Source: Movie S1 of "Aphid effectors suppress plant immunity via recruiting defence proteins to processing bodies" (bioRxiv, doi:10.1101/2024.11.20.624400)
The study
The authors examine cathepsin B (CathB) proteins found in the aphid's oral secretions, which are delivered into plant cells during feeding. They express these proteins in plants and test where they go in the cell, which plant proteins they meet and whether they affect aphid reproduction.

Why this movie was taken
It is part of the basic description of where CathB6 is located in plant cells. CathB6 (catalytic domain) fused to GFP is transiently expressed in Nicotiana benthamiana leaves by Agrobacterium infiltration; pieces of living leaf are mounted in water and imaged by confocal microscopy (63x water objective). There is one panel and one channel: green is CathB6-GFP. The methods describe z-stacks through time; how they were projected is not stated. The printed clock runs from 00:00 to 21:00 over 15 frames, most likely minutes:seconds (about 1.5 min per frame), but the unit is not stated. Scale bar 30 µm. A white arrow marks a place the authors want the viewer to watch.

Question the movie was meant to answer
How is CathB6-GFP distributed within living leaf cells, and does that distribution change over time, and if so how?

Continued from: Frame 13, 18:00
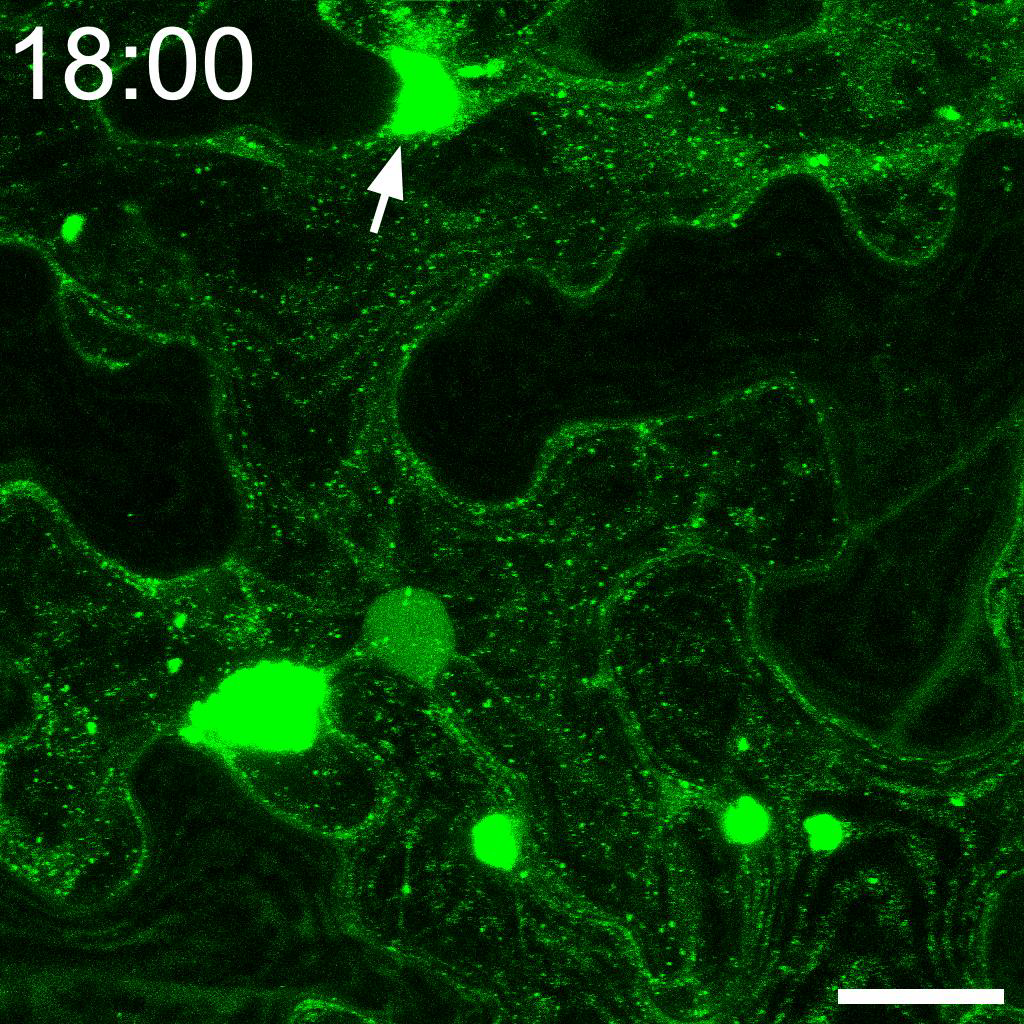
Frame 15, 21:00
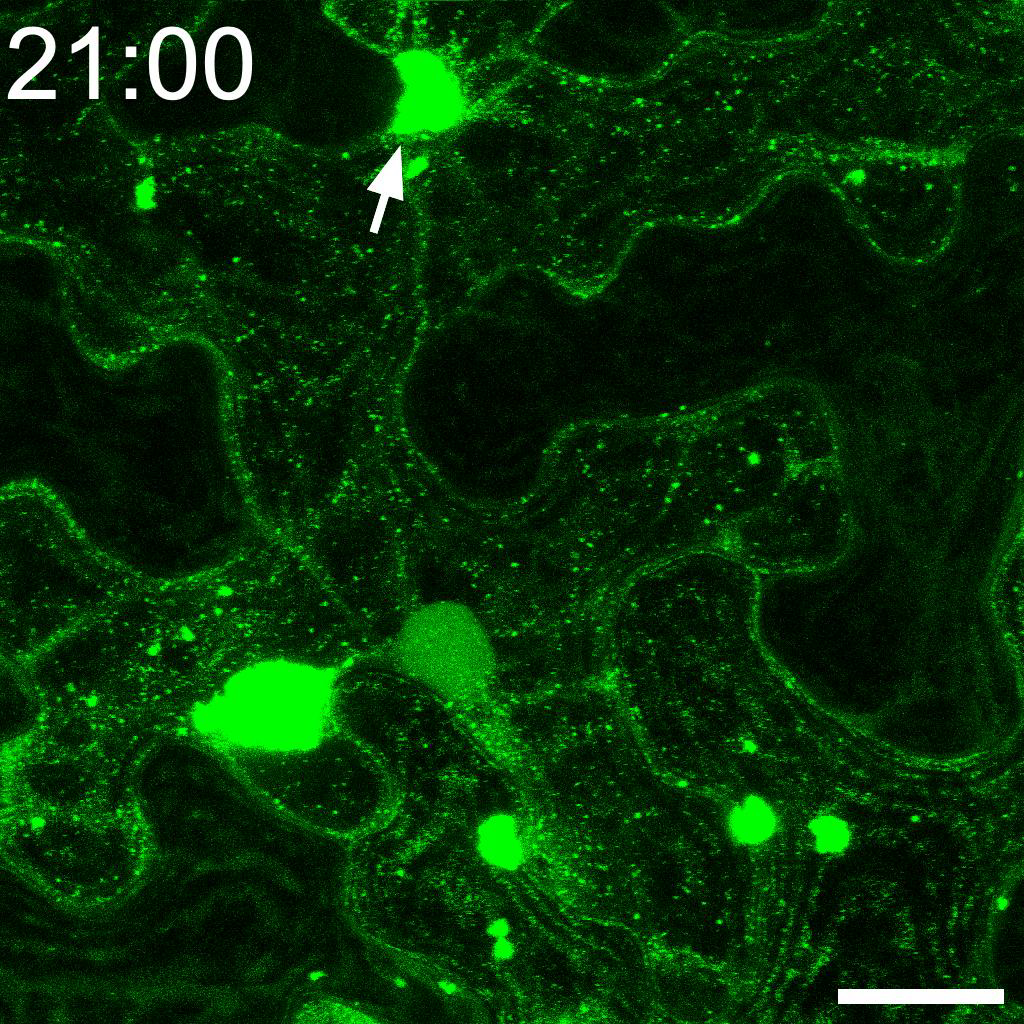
CathB6-GFP's largest body may have shed its end. The bead at its ragged end was gone and the end smooth at 19:30, with a separate body of about 4 µm lying some 6 µm beyond. Their similar sizes suggest detachment, but the body's area fell by only about 3%, within its usual variation, and another small body arrived nearby in the same interval, so delivery by streaming is also possible. By 21:00 the corner facing the nucleus had been drawn toward a connecting strand as the nucleus moved about 6 µm away, so strand tension probably deforms it.

The elongated structure beside the arrowed body left by 19:30. At 21:00 a similar small body lies on its other side, at the end of a new thin strand. It may be the same one rerouted; the arrowed body shows no growth, though so small an addition would be hard to see.

A touching pair newly appears in the lower cells, while the round pair stays apart. Over 21 minutes, CathB6-GFP keeps its diffuse, punctate and large-body pools, with smaller bodies meeting and parting, one well-supported merger whose added area the arrowed body still retains, and no visible depletion of puncta.

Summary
In living *N. benthamiana* epidermal cells, CathB6-GFP occupies diffuse cytoplasm, a smooth disc that is probably a nucleus, many small puncta, and a few large bright bodies. Streaming, probably actomyosin-driven, rearranges puncta and smaller bodies between frames, while most of the largest bodies keep their places once the slow drift of the whole field (about 8 µm in total) is allowed for.

At 01:30 three bodies appeared in the cell to the right of the arrow, and had gone by 03:00. The arrowed body carried a knob at 03:00, about the size of the smallest of the three, which was absorbed by 06:00. Its projected area rose from about 120 to 140 µm² and remained about 15 to 30% above its starting value to 21:00, while other anchored bodies changed by about 10% or less, so the knob probably added material. A chain touched the nucleus at 09:00 and had left by 10:30. The largest body's end was drawn out at 15:00, shortened by 16:30, and may have lost a bead by 19:30. Puncta persisted throughout.

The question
The movie largely answers the question. Every frame shows diffuse CathB6-GFP, puncta and large bodies, and neither puncta number nor diffuse signal shows a sustained decline, so this general distribution is stable for 21 minutes while positions and contacts change continually. The frames at 01:30–03:00 and 09:00–12:00 best show transport. Those at 03:00–06:00 support coalescence at the arrow, and 13:30–19:30 show deformation and possible shedding.

The movie does not show bodies forming, growing steadily or consuming puncta; the one lasting gain came in a single step. It cannot identify them as condensates, aggregates or compartments, because they are saturated, carry no second marker and are sampled only every 90 s. Motility does not decide this either: in other work, membrane-less P-bodies are also carried by myosin XI, through their component DCP1 (PMC8153422). Overexpression, without a GFP-only control here, also limits what this says about aphid-delivered protein.

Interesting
1. The probable nucleus ended roughly 17 µm from where it began, beyond field drift, partly reversing on the way. Its distance from the largest body rose from about 22 to 33 µm, and it changed shape as strands rearranged. In other work, myosin XI-I bound to WIT proteins controls nuclear shape and movement (PMC8153422). The movement is clear, its cause only likely. Test with a nuclear marker, an actin marker and latrunculin B.

2. Diffuse signal fills the probable nucleus, without large bodies clearly inside. This could be intact fusion entering, free GFP released by proteolysis, or overlying cytoplasm. Confidence in nuclear entry is moderate. Test with optical sections, immunoblotting for free GFP, and a catalytically inactive version.

3. The bodies deform but do not settle into spheres: the knobbly lower body was angular at 06:00, fringed with particles at 07:30 and more compact but still cornered afterwards, and the arrowed body kept its angular form after the merger. They may be viscous condensates or clusters of smaller units. Confidence is high for deformation and low for material state. Test with unsaturated fast imaging, FRAP, organelle markers and correlative electron microscopy.

